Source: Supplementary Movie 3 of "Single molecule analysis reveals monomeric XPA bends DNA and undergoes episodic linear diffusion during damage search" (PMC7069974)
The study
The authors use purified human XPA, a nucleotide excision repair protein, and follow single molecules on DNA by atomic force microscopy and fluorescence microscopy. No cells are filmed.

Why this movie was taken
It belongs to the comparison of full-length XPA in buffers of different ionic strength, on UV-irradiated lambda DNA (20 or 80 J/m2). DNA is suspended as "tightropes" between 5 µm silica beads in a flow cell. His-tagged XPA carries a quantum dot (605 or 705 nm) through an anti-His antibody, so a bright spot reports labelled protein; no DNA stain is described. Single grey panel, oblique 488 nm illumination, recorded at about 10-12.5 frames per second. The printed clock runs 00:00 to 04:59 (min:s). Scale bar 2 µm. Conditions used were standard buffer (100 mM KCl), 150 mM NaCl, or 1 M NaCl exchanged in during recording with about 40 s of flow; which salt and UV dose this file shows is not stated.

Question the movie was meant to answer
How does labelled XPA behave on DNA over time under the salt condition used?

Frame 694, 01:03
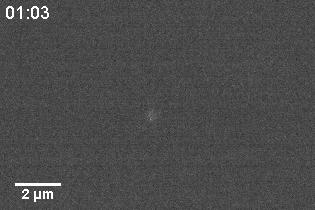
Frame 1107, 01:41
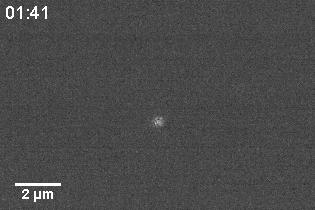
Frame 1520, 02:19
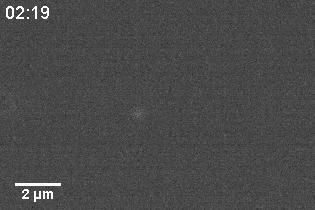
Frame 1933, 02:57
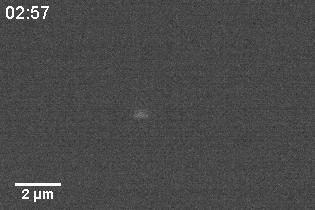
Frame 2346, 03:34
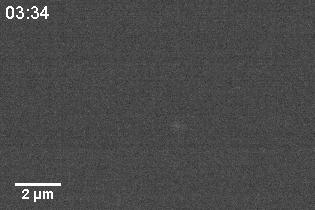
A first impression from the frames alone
XPA moves very fast yet stays on the DNA for nearly four minutes. From 01:03 XPA diffuses at about 0.7-1 µm²/s, and it is still on the line at 04:58, with almost no free complexes available to replace it. A weak, hopping contact would be expected to shorten residence as well as raise mobility, especially if salt caused the change, so speed and retention seem uncoupled here. Possible explanations are a loosely closed grip that cannot easily open, rapid rebinding after very short hops, or several XPA molecules on one quantum dot, where one contact holds while another lets go. The last would be a label effect and should be excluded first.

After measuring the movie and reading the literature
Repair protein slides fast without leaving salty DNA
In one recording, a labelled XPA particle begins to race back and forth along its DNA when what is very probably a strong salt buffer arrives, and is still there almost four minutes later, although strong salt would be expected to make it fall off.

The deciding tests are missing: how many XPA molecules the dot carries, how long such particles last at different salt levels, and whether competitor DNA removes them. What follows concerns one particle in one movie.

XPA searches DNA for damage. Here a quantum-dot-labelled XPA particle sits still on a stretched DNA for nearly a minute, varying by only 0.026 µm. The background is bright from 00:31 to 01:02, probably during buffer exchange. Small excursions start at about 59-62 s, and large ones follow at once. For the remaining 236 s it runs over about 2.2 µm of one straight line and never rests within 130 nm for longer than 1.65 s. It was found in 411 of 431 sampled frames, with no gap over 1.6 s. The same search along empty parallel lines succeeded in only 1-4 of 431.

The motion is confined, so the direct estimate of 0.41 µm²/s is low; simulated confined diffusion fits 0.7-1.0. Streaking within exposures gives about 0.45 and disagrees, perhaps because only compact spots were fitted. The particle also favours the right part of its track, which a flat box does not predict. The DNA itself is not swinging: sideways scatter is 0.03 µm everywhere.

Neither other movie shows the behaviour, and neither tests it. Particles persisted in all three movies, so persistence is ordinary in this assay; fast movement is the change.

Supplementary Fig. 7c almost certainly shows this recording: 1 M NaCl enters at about 61 s of 302 s and the zigzag lasts to the end. The authors read the speed as hopping, while a reviewer suggested weakened contact. I found no comment on retention.

Retention is the point of interest. In TRF proteins and RNA polymerase, salt shortens binding. Cohesin stays in 750 mM NaCl because its ring encloses DNA; XPA has no known ring. My leading explanation, not demonstrated, is several contacts on one dot: nominal mixing gives about 42% multiple loading for 705 nm dots but 10% for 605 nm (calculated). Which was used is not stated, so hopping by one XPA remains close behind.

I confirm the observation and only partly support the interpretation. Speed and retention coexist in 1 of 1 particle; zero losses bounds its lifetime only to above about 79 s. Cause and mechanism are untested, and nothing here extends to XPA in general. The next test is survival after the salt wash of dots carrying at most one XPA, with and without competitor DNA, as was done for Msh2-Msh3 at lower salt.

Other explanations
1. One XPA hopping with rapid rebinding (about 33%; the paper's model). For: D rises with salt (but only three long-range points at 1 M) and exceeds the sliding limit. Against: recapture should be weak near 1 M salt, yet no loss was seen. Untested: competitor DNA.
2. One XPA in a closed or semi-closed grip (about 10%). For: would explain speed with retention, as in cohesin. Against: small monomer with no known ring (established knowledge). Untested.
3. A holder other than XPA: antibody or dot stuck to or looped round DNA (about 8%). Against: dots and antibodies without XPA were used as controls, though not stated to be at 1 M.
4. Moving DNA, such as a flow-stretched broken tether (about 2%). The uneven occupancy, fuller at one end, would suit it. Against, decisively: 0.605 µm along but 0.030 µm across at every position; a one-end tether fluctuates at least as much across (established physics).
5. Replacement by fresh particles (about 2%). Against: no gap over 1.6 s and few free spots. Swaps shorter than the 0.55 s sampling cannot be excluded.
6. Drift, focus, splice or false detection (<1%). Empty-line control 1-4 of 431; spot flux does not vary with position (r -0.06).

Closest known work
Nearest: the source itself, PMC7069974 (opened), Supp. Fig. 7c, very probably the same recording. What is left as new is only the remark that the particle stays in 1 M salt, plus a confinement-corrected D; no mechanism.
- PMC5167347, cohesin (opened): nearest other behaviour. Stays on DNA in 750 mM NaCl, D 1.72 µm²/s; entrapment shown by cutting the ring or the DNA. Differs: a proven ring.
- PMC3936710, TRF1/2 on Qdot tightropes (opened): lifetime falls with salt (TRF2 10 s at 75 mM to 3.4 s at 225 mM ionic strength, though not monotonically; TRF1 1.8 to 0.3 s); D does not rise.
- PMC7957599, RNA polymerase (opened): D rises and retention falls with salt, up to 200 mM.
- PMC4742970, Msh2-Msh3 (opened): D rises fourfold; half-life 76 s, cut to 25 s by competitor DNA; a control with fewer than one antibody per dot.
- PMC6895271, XPC-RAD23B (opened): D about 10 times higher at 150 than 40 mM; dots in 40-fold excess.

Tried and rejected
- MSD slope as the final D: confinement flattens the MSD by 1.65 s. Single-run simulations were too noisy and were replaced by 40 runs per value.
- Chance detection along the line: rejected by the empty-line control.
- Broken tether, drift or focus, replacement: rejected as listed under rivals.
- Copy number from brightness: not usable, since brightness reports dots, not XPA molecules.
- Swaps or gaps shorter than 0.55 s: not testable, because only every 6th frame was decoded.
- Two scripts failed on coding errors and were rerun. A search for Qdot-valency artefacts gave nothing useful.

